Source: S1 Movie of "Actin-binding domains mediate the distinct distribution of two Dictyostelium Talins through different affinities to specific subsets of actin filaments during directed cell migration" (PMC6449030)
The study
The authors express fluorescently tagged talin A, talin B and fragments of them in Dictyostelium amoebae, and ask where in the cell each one is found and what determines this. Talins are proteins that link the actin cytoskeleton to the plasma membrane and to adhesion molecules.

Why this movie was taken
It is part of the basic description of full-length talin B in live migrating cells. Talin B-null cells express talin B tagged with GFP at its N-terminus, driven by the constitutive actin 15 promoter. The cells have been starved and are aggregating in a stream, where they migrate directionally. Grey level shows GFP-talin B only; there is no separate marker for actin or membrane. Expression varies strongly from cell to cell, so some cells in the stream have little or no signal. Single-panel confocal fluorescence, 63x objective, one frame every 5 s, 19 frames; the printed clock (min:s) runs from 00:00 to 01:30. Scale bar 20 µm.

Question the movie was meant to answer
How is GFP-talin B distributed within cells migrating in a stream, and does this distribution change over time?

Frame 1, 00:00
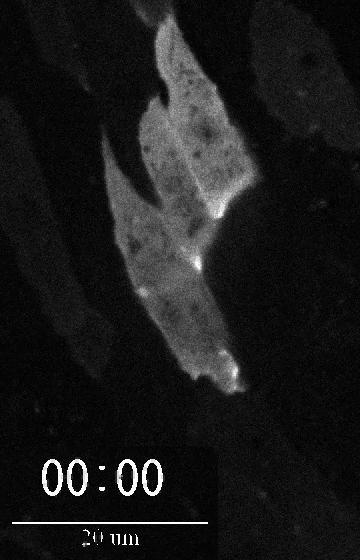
These starved Dictyostelium amoebae are aggregating in a stream. From other work, each cell in such a stream follows cAMP relayed by the cells ahead, pushes out an actin-rich front, retracts a contractile rear, and adheres to its neighbours and the substrate. Talin B can couple these activities: like other talins it has an N-terminal FERM head, which can engage membrane and adhesion proteins, and a C-terminal region that binds actin. GFP-talin B therefore reports where the protein is recruited from the cytosol to the cortex, and the movie asks whether that recruitment is polarised and how long it lasts.

Three well-expressing cells are packed together, each probably heading toward its broader or blunter end, with the tapered end trailing; movement must confirm this. Most talin B is cytosolic, filling the cell bodies and excluded from dark compartments, probably vacuoles and nuclei. A smaller pool is concentrated at the presumed fronts: along the blunt edge and corner of the uppermost cell, and as a patchy arc in the ragged protrusion of the long lowest cell. The pointed tails show no comparable enrichment. A bright spot also lies where the middle cell's tip meets the lowest cell, either a front pressed against a neighbour or contact-site recruitment, and a smaller spot sits on the lowest cell's free flank, so contact is not the only possible trigger. The fainter line between the upper two cells may partly reflect two adjoining cortices. The dim neighbours are low expressers, yet the one behind the uppermost cell already has an edge brighter than its body.

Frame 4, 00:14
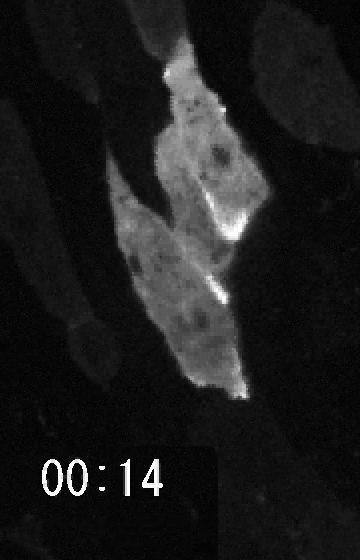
The cells are migrating broad end first, which confirms the fronts inferred earlier. The uppermost cell's tip advances about 3 µm in 14 s and its rear follows, so protrusion and retraction are roughly matched. Talin B travels with this tip: its spot grows into a broad patch, then becomes a V along the leading corner and the flank facing its neighbour. Retention at a moving edge suggests continual recruitment from the cytosol, probably coupling new actin to membrane.

Recruitment where cells touch is less steady. The spot at the middle cell's tip has faded by 00:09, and by 00:14 a bright strip has appeared farther along the contact below. It could be a thin protrusion of the middle cell or its neighbour's cortex. At 00:14 small spots also dot the uppermost cell's tail beside the dim follower and its free flank, so brief cortical recruitment is not confined to fronts.

The lowest front advances only about 1 µm, and its talin B arc shrinks toward the tip while the tail moves forward, so this cell shortens slightly before protruding again. The dim follower behind the uppermost cell carries a talin B-lined edge at its own blunt front, clear at 00:09, as it closes on the tail ahead.

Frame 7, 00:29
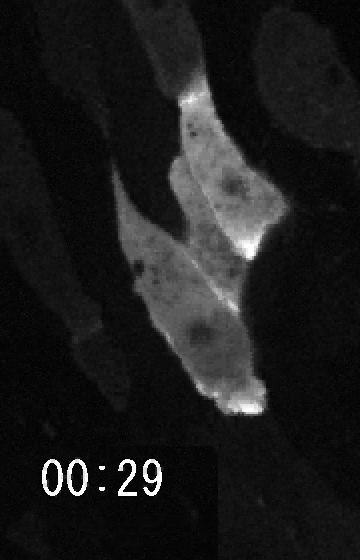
The lowest cell resumes protruding, and talin B is recruited as it does so. A narrow tongue at its leading corner grows step by step into a broad, ragged lobe, with talin B densest along the advancing edge. The pool thus expands with protrusion, as expected if it follows new actin, though actin is unlabelled here. The uppermost cell keeps advancing, but its V loses most of the flank arm and contracts to a cap at the tip, so contact with a neighbour does not sustain strong recruitment.

The bright contact strip thins to a line while the middle cell's body fills in up to its far end, favouring a thin protrusion of that cell. A single round dark compartment, probably the nucleus, is now clear in the lowest cell.

A band also forms across the uppermost cell's rear, from two spots at 00:24, and reaches about two and a half times the body signal, so a tail can briefly recruit talin B strongly. It lies against a dim follower, so it could be the follower's front or contact-site recruitment in the bright tail.

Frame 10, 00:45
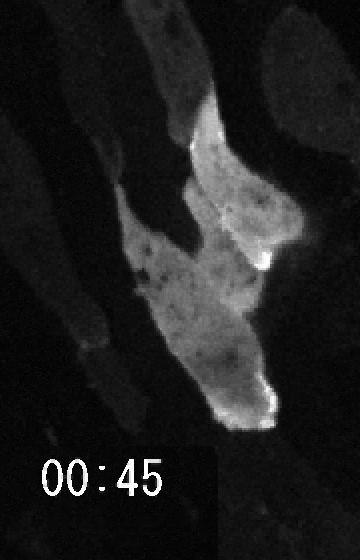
The lowest cell keeps protruding, and its talin B is reassigned as the active edge shifts. The patch on its lobe spreads by 00:34 into a rim around the tip. By 00:40 the front has smoothed into a blunt edge lined by a thin strip, and 5 s later the strongest signal lies along one flank of the front, where the edge bulges outward. Such fast relocation probably means local release and new recruitment from the cytosol. The nucleus and tail follow forward.

The uppermost cell keeps its talin B cap, weaker at 00:40 and compact again by 00:45, while its side lobe rounds outward without matching enrichment. Its rear band is gone by 00:34.

The dim follower repeats the same front behaviour at a lower expression level. A spot forms at its free leading corner at 00:34, and at 00:40 a short protrusion slides alongside the tail ahead, with talin B roughly three to four times the follower's body signal before it declines by 00:45. Front enrichment therefore does not need high expression. By 00:45 small spots return on the bright tail where this new front touches it.

The middle cell's contact strip also fades as its front broadens with diffuse signal. Contact-associated talin B is thus short-lived here.

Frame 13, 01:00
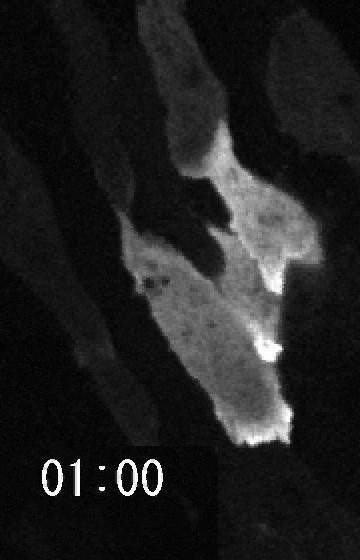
The middle cell builds a new front, and talin B concentrates in it within about 10 s. At 00:45 its leading end held only diffuse signal. A small spot appears at the tip by 00:50, a bright strip extends along the lowest cell's flank by 00:55, and by 01:00 the pool is a compact, knobbly protrusion as the cell slides forward. Since this strip led into a protrusion, some "contact" signal is probably a nascent front using the neighbour as its track, although contact may still help recruitment.

In the lowest cell, the flank patch peaks at 00:50, then the rim extends across the tip. By 01:00 the flank pool has roughly halved and the ragged leading edge dominates, so the active site has shifted back toward the direction of travel. The uppermost cell's cap persists as it advances, with a dip at 00:55.

Rears show no lasting pool: the spots on the uppermost cell's tail, strong at 00:50, decline by 00:55, and a spot on the middle cell's retracting tail at 00:55 is gone by 01:00. The dim follower's free leading edge becomes a clear talin B band by 00:55, about three times its body signal, so low expressers also polarise talin B. A still dimmer cell closing on the lowest cell's tail likewise has a faintly lined front.

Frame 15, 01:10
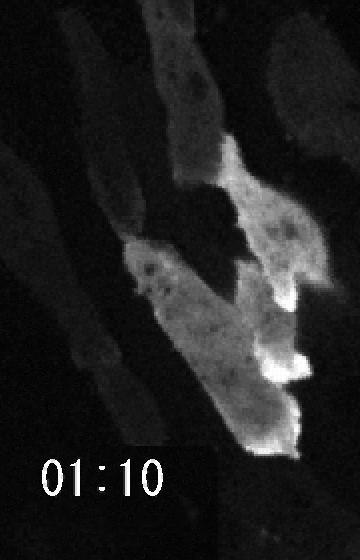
The middle cell widens its front and loads the new part with talin B within about 5 s. Its knobbly tip smooths and dims slightly at 01:05. By 01:10 the front spans the cell's width, including a blunt lobe pushed into open space, away from the lowest cell. That free lobe and the side touching the neighbour both reach the display's ceiling, so they cannot be ranked, but contact is clearly not needed for strong recruitment; local actin assembly probably is, though actin is unlabelled.

Protrusion alone may not suffice either: the uppermost cell's side lobe extends to a point with talin B close to the body level, while its cap stays bright and advances. The lobe's blurred edge may lie partly out of focus, so the comparison is tentative.

The lowest cell moves steadily. Its talin B concentrates along the leading edge at 01:05, and by 01:10 the adjoining flank is again strongly lined. Its pointed tail is drawn in and rounds up without enrichment as a very dim follower, its own front faintly lined, presses up behind it. Retraction here does not require a visible talin B pool.

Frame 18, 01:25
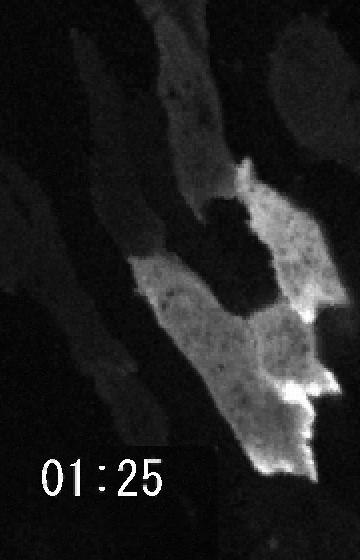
The middle cell reorganises its front, and talin B follows within 5 s steps. By 01:15 its free lobe has drawn to a point with talin B across the whole leading edge. At 01:20 this becomes a smooth crescent that also runs back along the flank against the lowest cell. By 01:25 it has broken into a patch at the contact corner and another at the free tip, and the flank keeps only a faint line. The pool thus probably turns over locally as one broad front divides into competing protrusions. The patch at the corner may include the lowest cell's own edge.

The lowest cell's front pool shrinks by 01:20 to two separate patches, one at a leading corner and one on the bulging flank, then lines the front and that flank again as the opposite corner extends.

The uppermost cell's retracting tail again brightens beside the follower at 01:15–01:20 and is weaker by 01:25, so contact may recruit some talin B there, although bunching of the tail could contribute. The follower itself pushes a thin spike into open space, and talin B is concentrated in it from its first appearance at 01:15, reaching about three times the body signal at 01:20 before dimming at 01:25. This free spike loads without a neighbour to touch.

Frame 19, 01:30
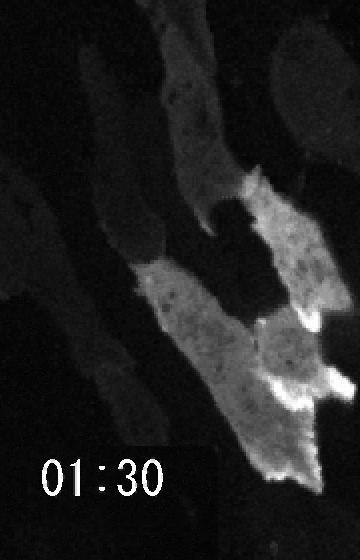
The middle cell now extends both of its competing protrusions, and talin B loads into each. The free tip lengthens within 5 s into a blunt lobe filled with talin B, while the contact patch spreads into an arc around the other advancing corner. The stretch between them is dimmer, consistent with recruitment at separate, probably actin-driven sites. Because the arc follows this cell's outline while the lowest cell's adjoining flank dims, most of it probably belongs to the middle cell.

The lowest cell pushes its pointed corner forward, its talin B still lining the ragged front. The uppermost cell's cap sharpens into a V, whereas its side lobe blunts without enrichment and its tail band dims.

The follower's spike lengthens and brightens again to about three times the body signal, so its talin B fluctuates within seconds, as in the brighter cells. A small spot on the middle cell's rear corner, where a gap opens from its neighbour, may be a transient adhesion. Overall, talin B stays front-biased throughout the movie, but its exact position is remodelled within seconds.

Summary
Streaming Dictyostelium amoebae extend fronts and retract tails. From other work, they follow relayed cAMP, and talin B can link actin to the membrane. Here most GFP-talin B stays cytosolic, while a smaller cortical pool concentrates mainly at the advancing fronts of three bright cells. The uppermost cell keeps a compact cap at its leading corner from 00:00 to 01:30 while that tip advances about 15 µm, so the pool is probably renewed as the cell moves. The lowest cell barely advances until 00:14, then protrudes a talin B-rich lobe by 00:29. Its pool shifts to a flank at 00:45 and back to the ragged leading edge by 01:00. The middle cell shows recruitment during front building: diffuse signal at 00:45, a bright knob at 01:00, a front-wide band at 01:10 and two loaded protrusions at 01:30. A dim follower does the same at low expression, with a protrusion at 00:40, a front band at 00:55 and a free spike from 01:15 reaching about three times its body signal. Rear and contact signals are briefer, though occasionally strong. Local exchange with the cytosol probably drives this remodelling, but moving or folding cortex could contribute.

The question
GFP-talin B is cytosolic, with strong enrichment at the front. This bias lasts throughout, but its exact position and extent change within 5–10 s. The frames at 00:00, 00:29, 01:00 and 01:30 show the persistent polarity; 00:29–01:00 (lowest cell) and 00:45–01:30 (middle cell) show the remodelling. Tails lack a lasting pool, although the uppermost cell's tail brightens briefly around 00:29, 00:50 and 01:15–01:20. The movie answers the question clearly for the three bright cells; the follower supports the same pattern at low expression, while the dimmest cells remain hard to judge. In companion movies, a PRR-VHP fragment of talin B also collects at an advancing tip, whereas I/LWEQ alone lines the cortex most strongly at trailing ends, so the front bias probably depends on the C-terminal PRR-VHP part. One optical plane, no membrane, actin or volume marker, signal at the display's ceiling in the brightest fronts, and constitutive expression leave the mechanism, the contribution of cell thickness and endogenous levels unresolved.

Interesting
1. The uppermost cell's side lobe protrudes with little talin B at 01:10, while its cap stays bright; the dim follower's spike, by contrast, loads from its first appearance. Talin B may mark one class or stage of protrusion. Confidence is low to moderate, because the lobe may be partly out of focus. Image z-stacks with actin and membrane markers.

2. The middle cell's front divides into two talin B-rich protrusions by 01:30, with dimmer cortex between them. Talin B might stabilise competing fronts or simply follow actin. The split is clear, its cause unknown. Co-image an actin marker to see which comes first, use FRAP to measure exchange, and compare splitting in talin B-null cells.

3. The uppermost cell's tail brightens where the dim follower touches it, at 00:24–00:29, 00:50 and again at 01:15–01:20. Head-to-tail adhesion might recruit talin B transiently, but tail bunching or overlap could explain it. Confidence is low. Mix cells with two talin B colours, add a membrane marker, and compare mutants lacking cell-cell adhesion proteins.

